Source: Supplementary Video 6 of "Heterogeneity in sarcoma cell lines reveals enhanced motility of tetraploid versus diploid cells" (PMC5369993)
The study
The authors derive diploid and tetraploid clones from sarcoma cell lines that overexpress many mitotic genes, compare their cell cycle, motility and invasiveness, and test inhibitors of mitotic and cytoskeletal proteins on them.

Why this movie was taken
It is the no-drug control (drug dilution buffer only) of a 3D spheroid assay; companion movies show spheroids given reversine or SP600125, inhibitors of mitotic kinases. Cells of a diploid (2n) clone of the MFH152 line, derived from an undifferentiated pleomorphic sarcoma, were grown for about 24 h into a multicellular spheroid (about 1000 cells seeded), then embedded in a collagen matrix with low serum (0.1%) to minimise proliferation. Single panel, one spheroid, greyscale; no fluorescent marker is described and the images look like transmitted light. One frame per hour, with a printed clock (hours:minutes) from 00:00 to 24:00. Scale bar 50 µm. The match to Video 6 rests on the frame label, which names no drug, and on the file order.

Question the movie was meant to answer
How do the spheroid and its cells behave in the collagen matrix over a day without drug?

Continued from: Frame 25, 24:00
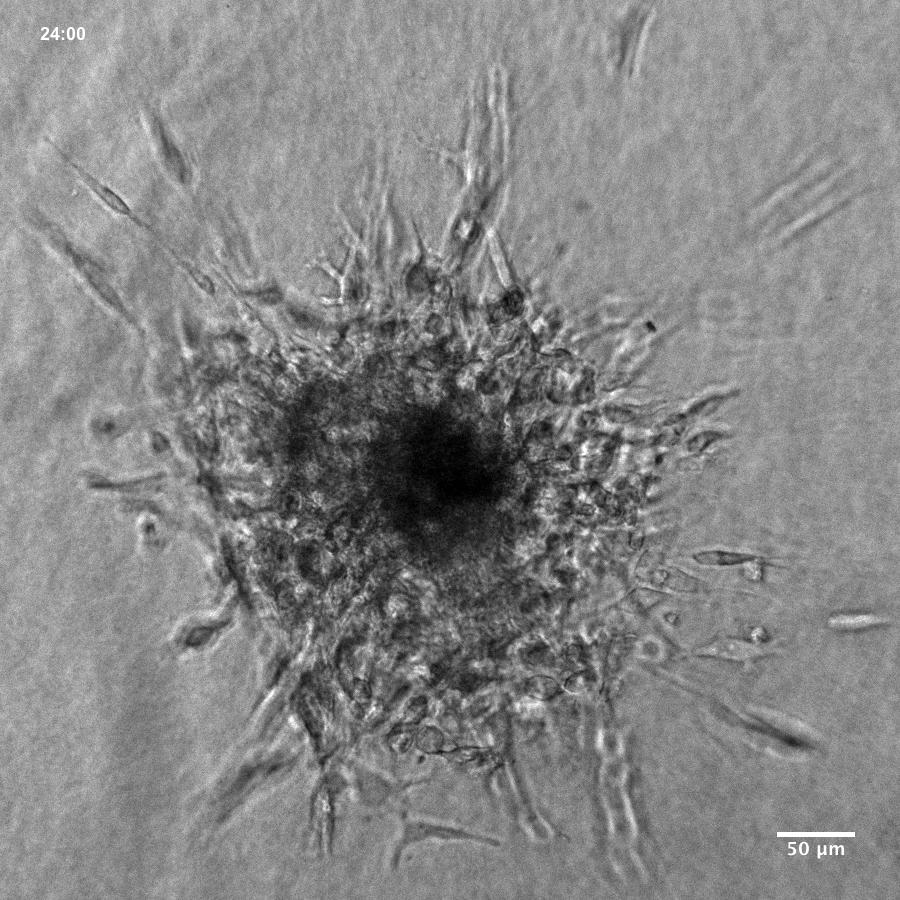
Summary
These sarcoma cells invade by gripping and pulling collagen until traction overcomes cohesion with their neighbours. At 00:00 they formed a compact ball of about 120 by 145 µm bearing short spikes. By 03:00 the right flank had loosened and the gel had begun to move inward. By 06:00 cells were entering the gel while it converged on the spheroid at its fastest, about 3 µm/h, direct evidence of contraction that probably runs through integrins and actomyosin. By 09:00–12:00 invasion combined single spindles with multicellular arms and involved most of the perimeter; the lower-left margin joined last, by 15:00–18:00. Convergence held at roughly 1–2 µm/h until about 19:00, then fell below 1 µm/h while cells kept dispersing. Movement came in bursts: between 18:00 and 21:00 two spindles averaged about 20–26 µm/h, whereas others stalled, rounded, branched or fell back. Some apparent separations were reversed or could not be confirmed.

By 24:00 the loosened mass was roughly 300 µm across around a dense core, with spindles well beyond it and at least one out of view. I saw no proven division, only two candidates (left side by 20:00, lower margin at 22:00–24:00), so migration and spreading probably dominate.

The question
Without drug, the spheroid loosens progressively and its cells invade collagen on all sides over the day, both as individuals and as connected arms. The movie answers this clearly at the level of spheroid behaviour: compare 00:00 (compact, spiked), 06:00 (first cells entering the gel), 12:00 (most of the perimeter), 18:00 (long spindles and arms) and 24:00 (wide dispersal). It answers only partly for individual cells, because hourly frames, one focal plane and crowding obscure identities, divisions and deaths. In the companion movies, the spheroids given reversine or SP600125 stay compact, so this spread is not simply what any spheroid does in this gel; but one spheroid per condition cannot show variability, and nothing here tests tetraploidy. Protease use and molecular mechanism are not shown.

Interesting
1. The cells pull the matrix far beyond their margin. Gel more than about 190 µm from the spheroid's centre moved some 30 µm inward between 01:00 and 24:00, and a speck at the upper right moved roughly 45 µm after allowing for drift, although passing arm cells may also have moved it. The gel around the reversine spheroid hardly moved, so convergence is not a property of the gel alone. With SP600125 an inward shift in the first three hours, perhaps settling or early contraction, stopped without invasion. In fibrosarcoma spheroids, contraction precedes invasion and falls sharply with myosin II or ROCK inhibition or loss of β1 integrin (PMC4791242). I am confident of contraction, less so that it aligns tracks that guide cells. Test with embedded beads, collagen reflection imaging and myosin inhibition.

2. Rounding can be reversible: at the lower right a cell rounded, re-elongated and rounded again between 12:00 and 15:00, and two bodies rounded at 15:00 probably became the fast top spindles. This could be adhesion loss or switching between mesenchymal and amoeboid states; other granular bodies may be dying. Confidence is moderate. Test with minute-scale imaging, actin and histone reporters, a death dye and ROCK inhibition.

3. Branched fronts do not have one simple effect on speed. The lower cell branched by 15:00, stalled after resolving to one process at 16:00, re-branched by 19:00 and lay nearly parallel to the margin by 24:00; but a forked upper-left cell travelled about 70 µm by 18:00, and a forked lower-right spindle moved on for two hours. Branching may serve turning more than slowing. Confidence is low, with only three cells. Test by 3D tracking of many cells, with Rac activity reporters and collagen of controlled alignment.

